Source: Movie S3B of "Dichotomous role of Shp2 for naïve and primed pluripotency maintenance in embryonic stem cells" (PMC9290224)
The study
The authors compare mouse embryonic stem cells with normal or reduced Shp2 (knockdown of its gene, Ptpn11) in two kinds of culture: naïve conditions (LIF plus inhibitors of Mek1 and Gsk3β) and primed conditions (bFGF and Activin).

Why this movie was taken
It is one of four matching movies, wild-type or knockdown cells in each medium. This one shows wild-type cells, without Shp2 knockdown, in bFGF/Activin; the label reads "WT bFgf/ActivinA". It is a single transmitted-light panel with no fluorescent marker shown; grey levels show only cell outlines and texture. The methods give one image per hour. Scale bar 500 µm. The printed clock starts at 0 h and reads 66 h in the last usable frame, but the printed totals differ between these frames (23 and 77 images), so the movie may join separate recordings and the clock may restart.

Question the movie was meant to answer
How do wild-type cells behave over time in bFGF/Activin medium, in number, shape and grouping?

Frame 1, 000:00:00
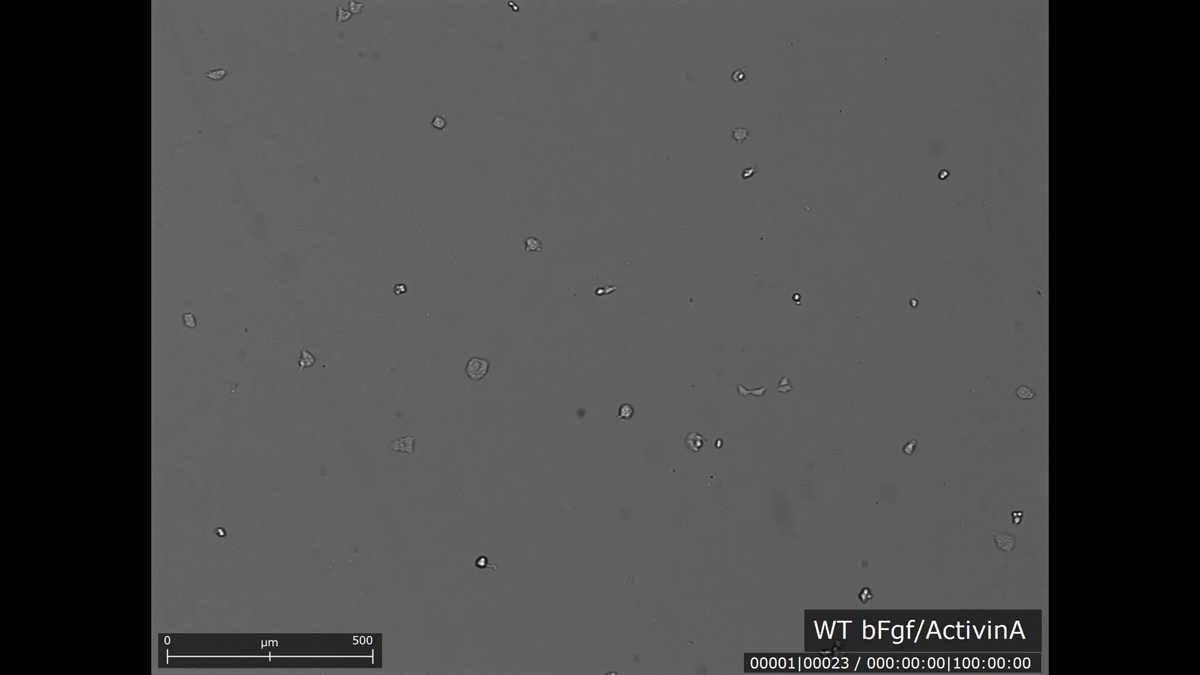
These are wild-type mouse embryonic stem cells, pluripotent cells that can hold a naïve state, like that of the early epiblast, or move to a primed one, resembling the epiblast after implantation. In bFGF/Activin, known signalling favours the primed state: Activin acts through Smad2/3, while bFGF activates its receptors and, with Shp2 relaying the signal, the Ras–Erk pathway. Naïve medium instead blocks Mek1, just upstream of Erk. With Shp2 intact, these cells are the baseline for the knockdown, and the movie tests how they multiply, change shape and group under these signals.

At the start the population is very sparse, with roughly thirty single cells or tiny groups separated by wide bare substrate, so most cells have no neighbour to adhere to and no established colony is present. Many have already attached and spread: some are flat and polygonal, a few up to about 60 µm across, and others are drawn out with short protrusions. Two elongated cells meet at a narrow junction, perhaps recent daughters or chance neighbours. The rest are compact and refractile, some as clumps of two to four small bodies. These are probably weakly attached, dividing or dying cells; one frame cannot separate these options, or show pluripotency state, which no marker reports here.

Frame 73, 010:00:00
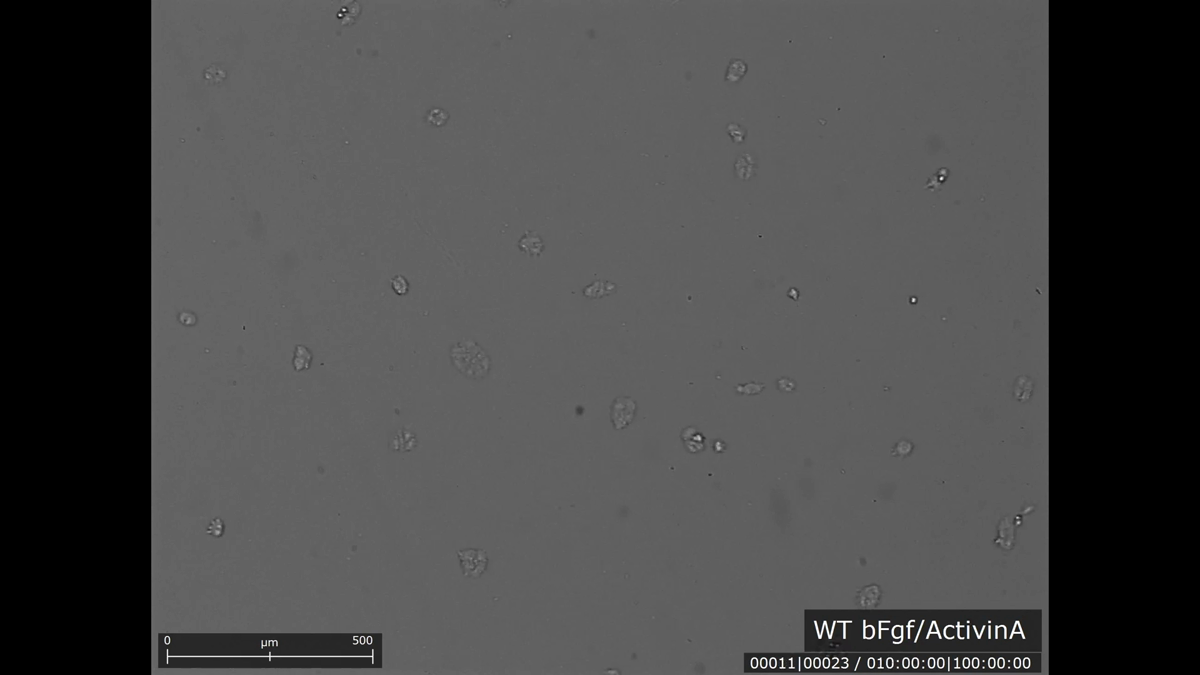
The cells are settling onto the substrate and beginning to build small, separate colonies. About half of the compact, refractile cells flattened within two hours and most of the rest by five to six, so they were mainly viable cells that had not yet spread or were dividing, rather than dying ones. Spreading over these hours probably reflects integrin adhesion and actin-driven protrusion. About five small bodies are still refractile at 10 h and may be dead, dying or poorly attached.

Growth is slower. The largest patch widens from about 60 to nearly 100 µm and looks granular and subdivided, so it is probably a small colony and may already have been one at the start. At 5–6 h, bright rounded bodies appeared in it and were gone by 7 h, as expected of mitotic rounding followed by respreading; a group at lower centre did the same at 3–5 h. Islands stay almost where they began and their number barely changes, so growth seems to come from daughters remaining together, probably through E-cadherin, with little merging. The elongated pair has shortened into compact forms.

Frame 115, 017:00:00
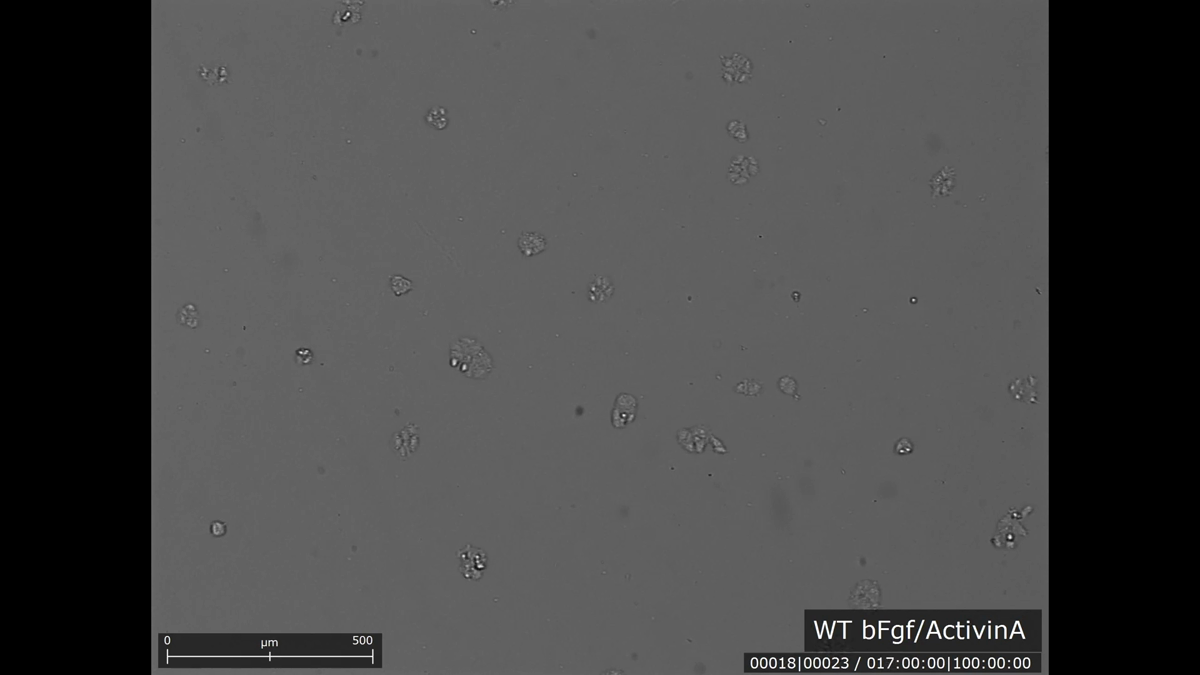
The cells are dividing out of step with one another, and most islands are growing in place as their daughters stay together. Bright rounded bodies, often paired, appear in different islands at different hours: one island near the largest colony at 11 h, two neighbours at 12 h, another at 15 h. Most flatten again within one to three hours, fitting mitotic rounding and respreading. Two upper islands widen from about 55–65 to 75 µm and now show several lobes, probably individual daughters held loosely together. The largest colony barely enlarges and at 17 h carries a bright pair at its edge, perhaps newly separated daughters, though dying cells could look similar.

Growth is uneven. One previously spread group contracted by about 11–13 h and remains compact, suggesting poor attachment or stress, while a few small bodies still have not spread. Islands stay anchored; only one close pair spreads into contact, so division rather than migration still dominates. Shape alone cannot show whether priming has begun.

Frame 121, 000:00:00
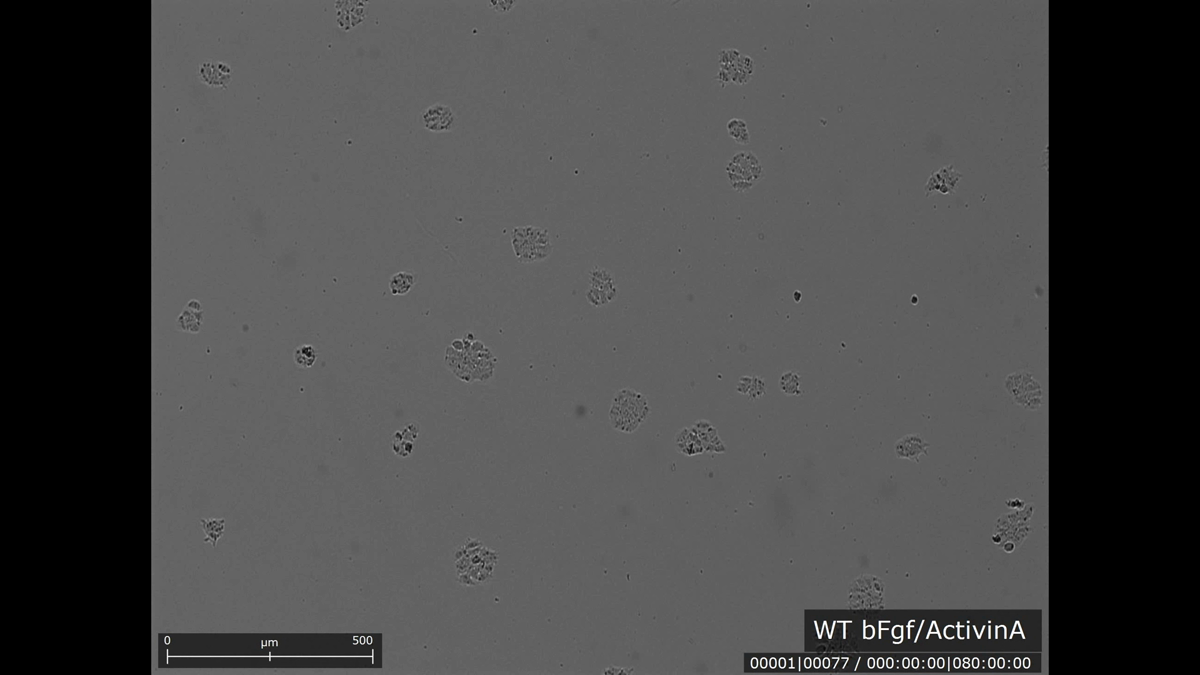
The islands have kept growing where they stand and have closed up into more coherent colonies. The clock has restarted, but the same islands sit in the same places, so this is the same culture after an unrecorded gap and no growth rate can be read from it. Several islands near the centre widened from about 65–70 to 95–105 µm, roughly doubling in area, while the largest went from about 105 to 125 µm. Proliferation probably contributes most, with some spreading.

Within islands, lobes or neighbours that were separate now adjoin: the split island below centre and the loose group at the right edge each form one continuous patch, probably as daughters spread and cadherin contacts extend. One compact group spread into a flat island and another put out short protrusions, so their compactness was reversible. The two isolated small bodies still have not spread and are probably dead. The focus has changed, so the darker granules are not evidence of death or differentiation.

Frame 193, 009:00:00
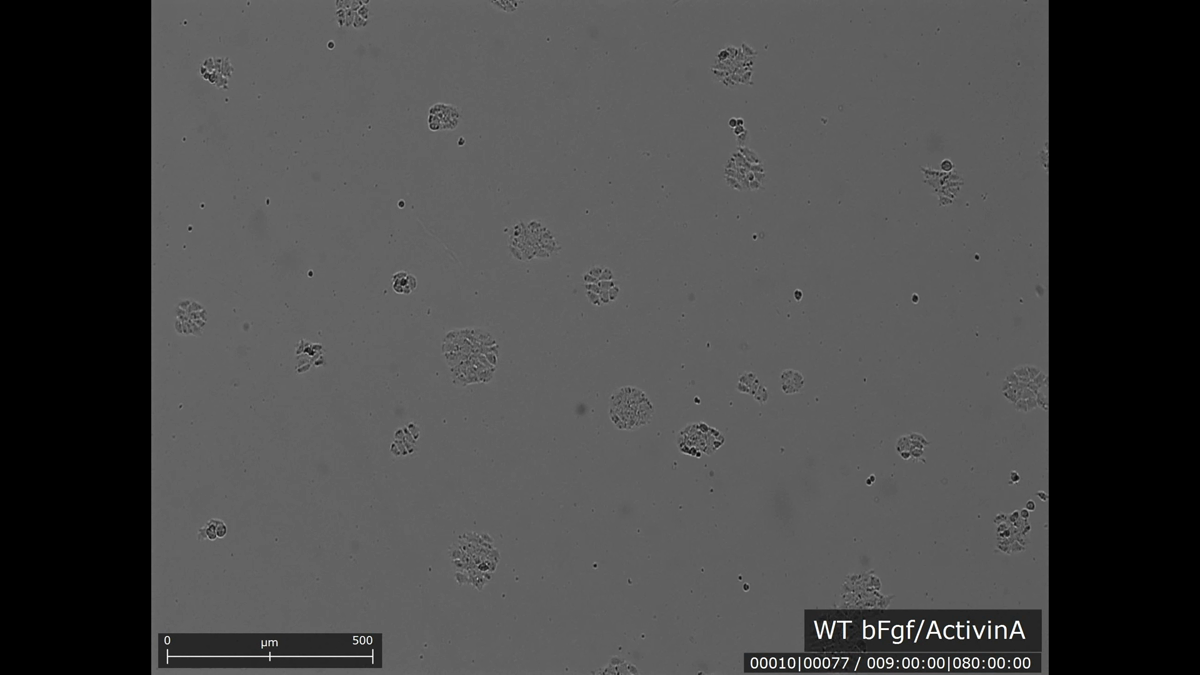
The larger colonies keep proliferating where they sit, while smaller groups diverge in how well they hold the substrate. In the largest colony, one cell rounds up at 3 h and is gone by 5 h. Two more appear by 7 h and are gone by 9 h, as are rounded cells in its central neighbour, fitting unsynchronised mitoses followed by respreading. The largest colony widens from about 125 to 140 µm, a modest gain that could combine added cells with flattening. Its cells stay in a flat, cohesive sheet.

One compact group to its left spreads into a looser patch with protrusions, whereas the triangular island contracts into a rounder, refractile cluster. A small group above another colony stays rounded from about 5 to 9 h, longer than the other rounding episodes, so poor adhesion or death is more likely there. Small bodies newly scattered on bare substrate at 9 h are probably shed cells or debris that settled, since they match no visible migration. Loss may therefore offset some growth; priming remains unreadable.

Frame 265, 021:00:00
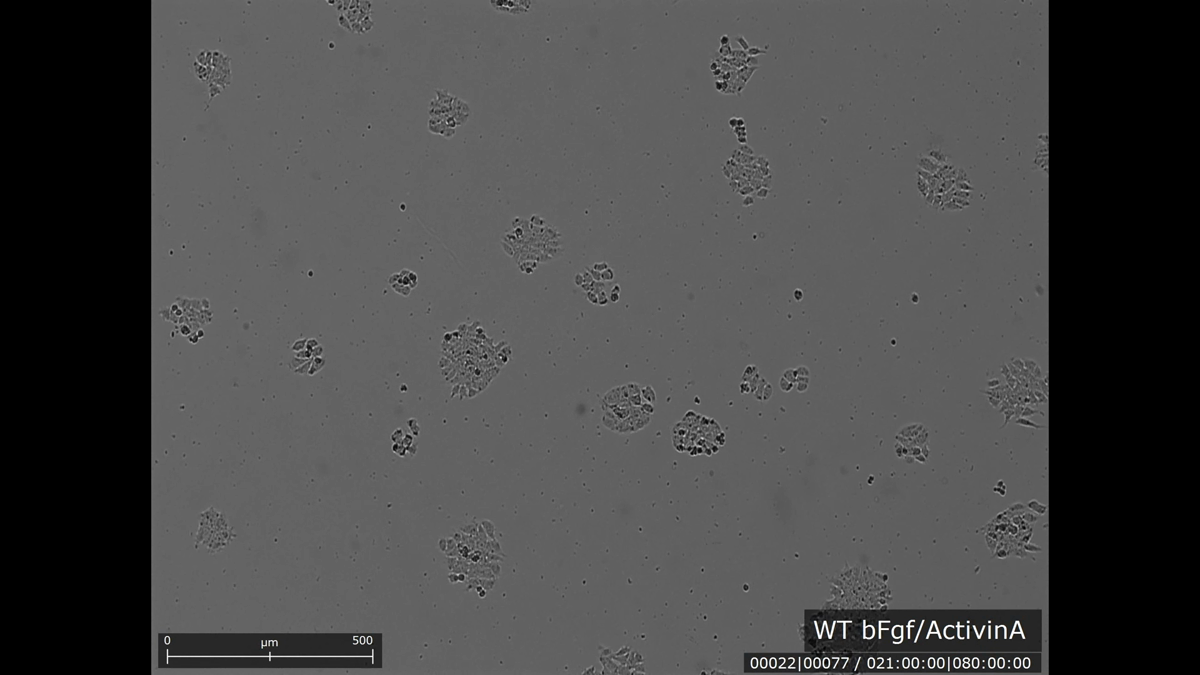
The colonies are still growing in place by division, but growth is uneven and some margins are loosening. The largest colony widens fairly steadily from about 140 to 175–190 µm, and its central neighbour from 105 to 130 µm. Colonies remain separate, so merging adds little.

Two upper islands and the compact group at lower left flatten by about 13–15 h, so compactness there was again reversible. Their spreading probably needs integrin adhesion and actin protrusion. At the topmost and right-edge colonies, pointed or elongated cells now extend outward, suggesting stronger traction or weaker cell–cell cohesion at the rim. This could fit bFGF/Erk signalling, but does not demonstrate priming.

Rounded cells recur at the largest colony's right edge from 13 h. Some may be successive mitoses, but weakly attached or dying cells are possible. The small rounded group suspected of poor adhesion stays rounded for all 12 h, supporting that reading over mitosis. More fine particles dot the substrate, possibly debris from cell loss.

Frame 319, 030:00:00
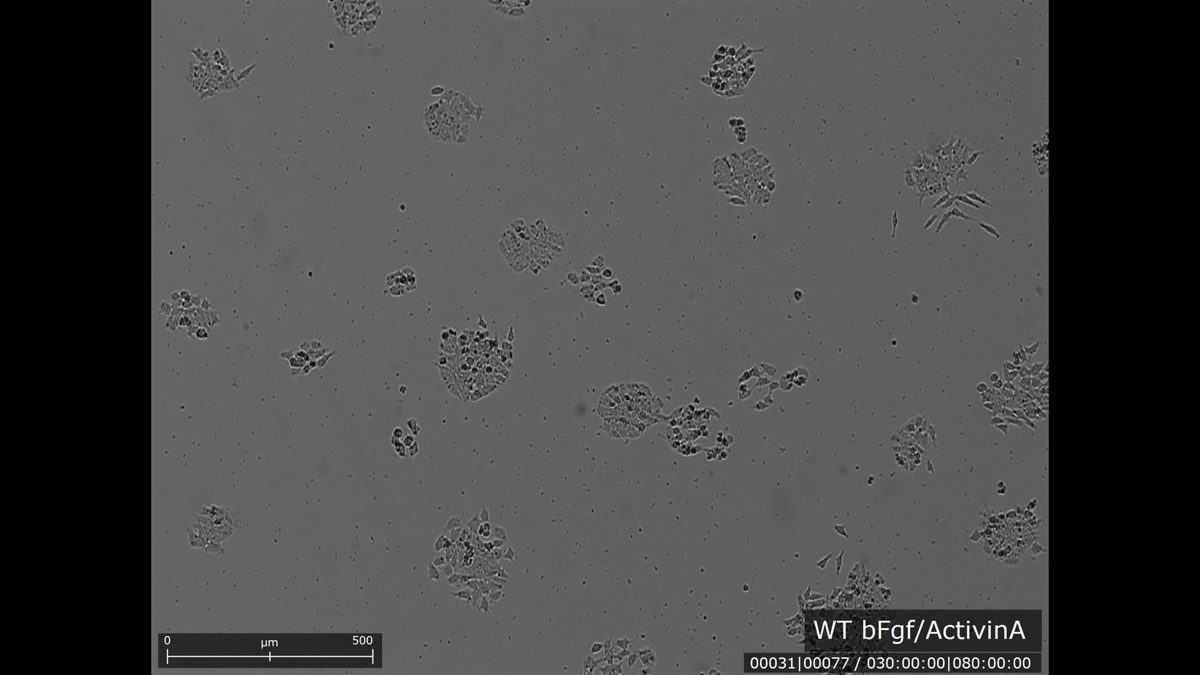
Some colonies have begun releasing migratory cells, so the earlier picture of growth almost entirely in place no longer holds everywhere. At the large lower-right colony, rim cells extend pointed protrusions by 24–25 h, and separate spindle-shaped cells lie outside it from 27 h. The upper-right colony loosens at its lower margin over the same hours, and by 30 h several elongated cells lie up to about 100 µm away. This sequence fits actin-driven crawling with weakened cadherin adhesion, resembling a partial epithelial–mesenchymal transition. In other work, Erk and Smad2/3 signalling can promote such changes, but without markers, priming, differentiation and simple scattering remain indistinguishable.

The response is uneven. The largest colony barely widens and stays cohesive with more rounded cells, possibly mitotic or weakly attached, while the one below it spreads from about 160 to 215 µm with jagged edges. The central compact colony opens internally and touches its neighbour, and two small islands join, so spreading now brings colonies together.

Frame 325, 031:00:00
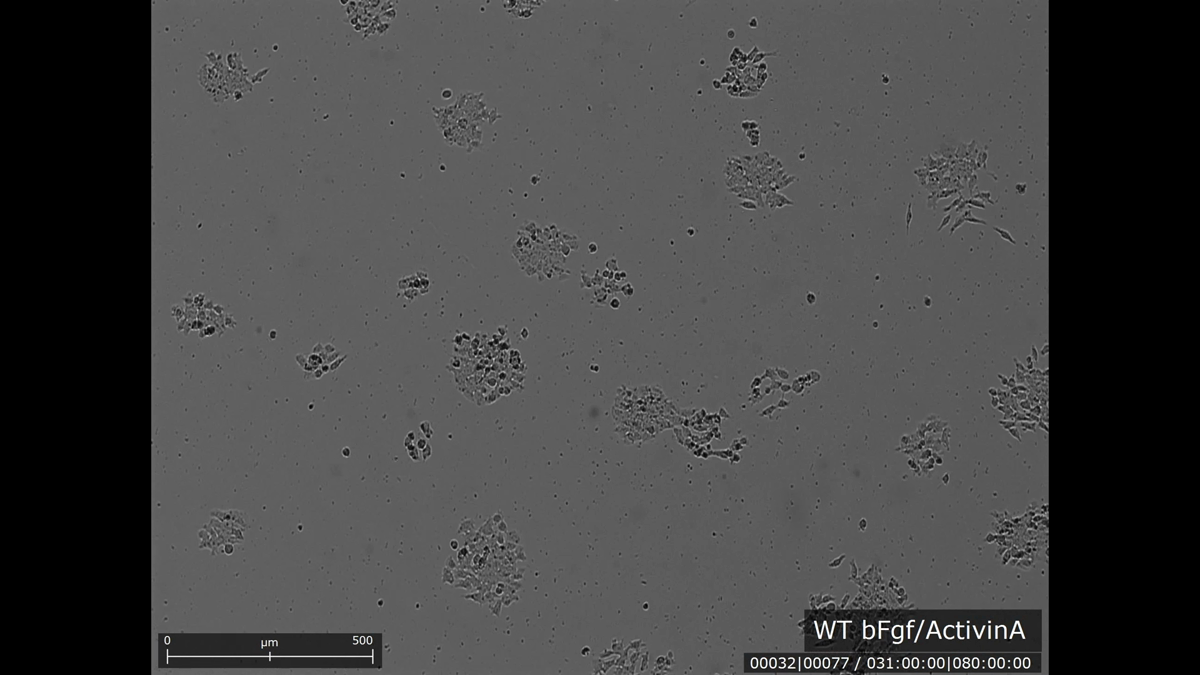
Several cohesive colonies abruptly loosen at their margins, while rounded bodies, perhaps shed cells, collect on the bare substrate. In a single hour the smooth-edged upper-left colony, the one on the upper right and the central compact colony become ragged with pointed rim cells, and the central one joins its neighbour more broadly. Rim cells probably protrude or pull on the substrate as their cell–cell contacts weaken.

More than ten round bodies now dot the open areas, while several earlier ones have gone and two firmly placed ones remain. All the colonies shift together, so the plate was probably disturbed, perhaps by a medium change that dislodged loose cells and let others settle. Fresh growth factors could also have prompted the loosening, though handling stress is possible. A pointed cell at the largest colony's edge appears to have contracted into a compact body outside it, whereas the upper-right spindle cells stay spread, so they adhere well. Neither death nor priming can be read from shape.

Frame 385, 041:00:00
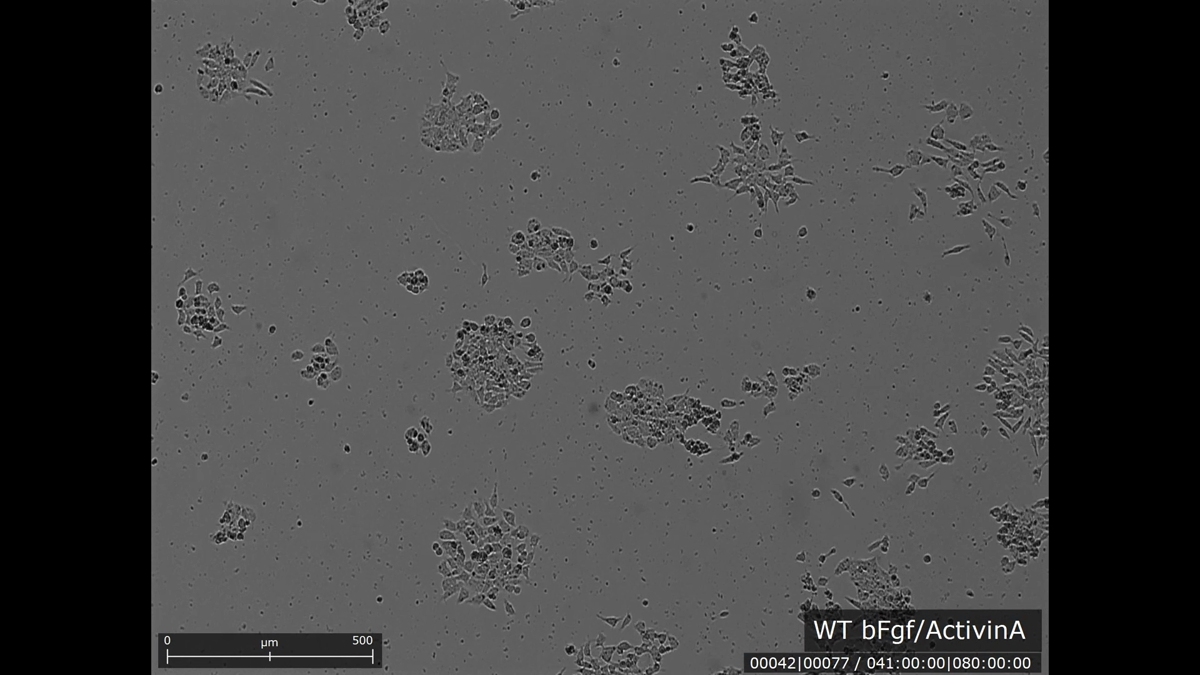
The colonies are now splitting into two behaviours, scattering and cohesive growth. The upper-right colony largely breaks apart, its cells spreading over about 400 µm, compared with roughly 255 µm at 31 h. The colony below the topmost one turns star-shaped as its rim cells extend pointed protrusions. One spindle cell can be followed from a colony near the centre: it stretches out from the lower-left margin at 37–38 h, is free by 39 h and lies roughly 65 µm off at 41 h, so this is migration of an attached cell. A second cell leaves the same margin at 38–40 h and seems to have rejoined the colony by 41 h, so escape can reverse. Weakened cadherin contacts and stronger integrin traction are a probable cause.

The largest colony (about 180 to 240 µm) and the one below it (about 200 to 260 µm) widen while mostly staying together, probably through division plus flattening. Loosening is partly reversible: the upper-left colony becomes smoother again, and the lower-left island extends, then contracts. Two small clusters barely grow, and most settled round bodies never spread, so they are probably dead or poorly adherent.

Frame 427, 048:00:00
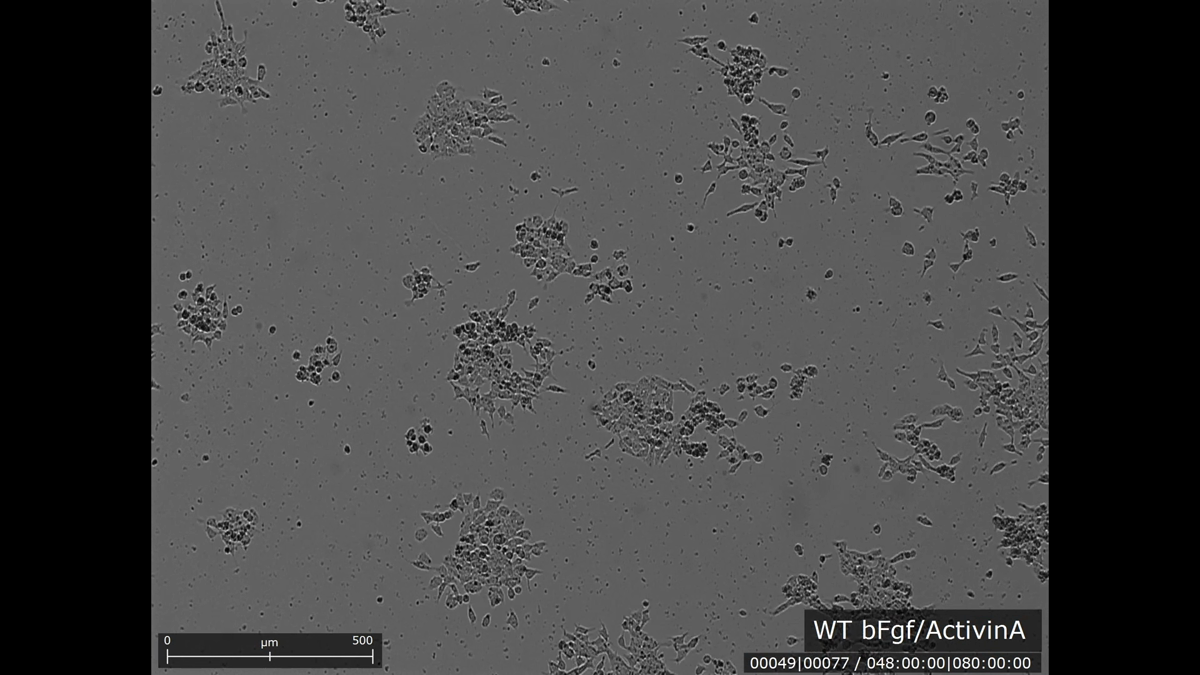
Scattering has now reached the colony that had held together best, so the split described at 41 h reflects timing more than two fixed cell types. The largest colony begins to open from within by 42–43 h, with a bare gap about 40–50 µm across that reaches about 60–75 µm by 47 h. At its upper rim a rounded cell becomes a pair at 42 h, probably a division, and two spindle cells pull away from that spot between 43 and 46 h. Its outline otherwise stays rounded until about 45 h; by 46–47 h its lower rim cells extend spindle-shaped protrusions, as if contractile pull and substrate traction now exceed cadherin cohesion. The colony below it sheds flat single cells along its margin. By 47–48 h the upper-left colony has sent out a long process, and the small compact group beside the largest colony has put out protrusions.

Dispersal continues on the right: the upper-right colony is reduced to loose groups, and single cells from the right-edge colony enter the open space between the two. Elongated cells there change shape and position hourly, fitting active crawling. Several rounded groups appear among them; one persists throughout, from 43 to 48 h, long for mitosis, so it may be poorly attached cells. Some compact clusters still do not scatter. Priming remains unmarked.

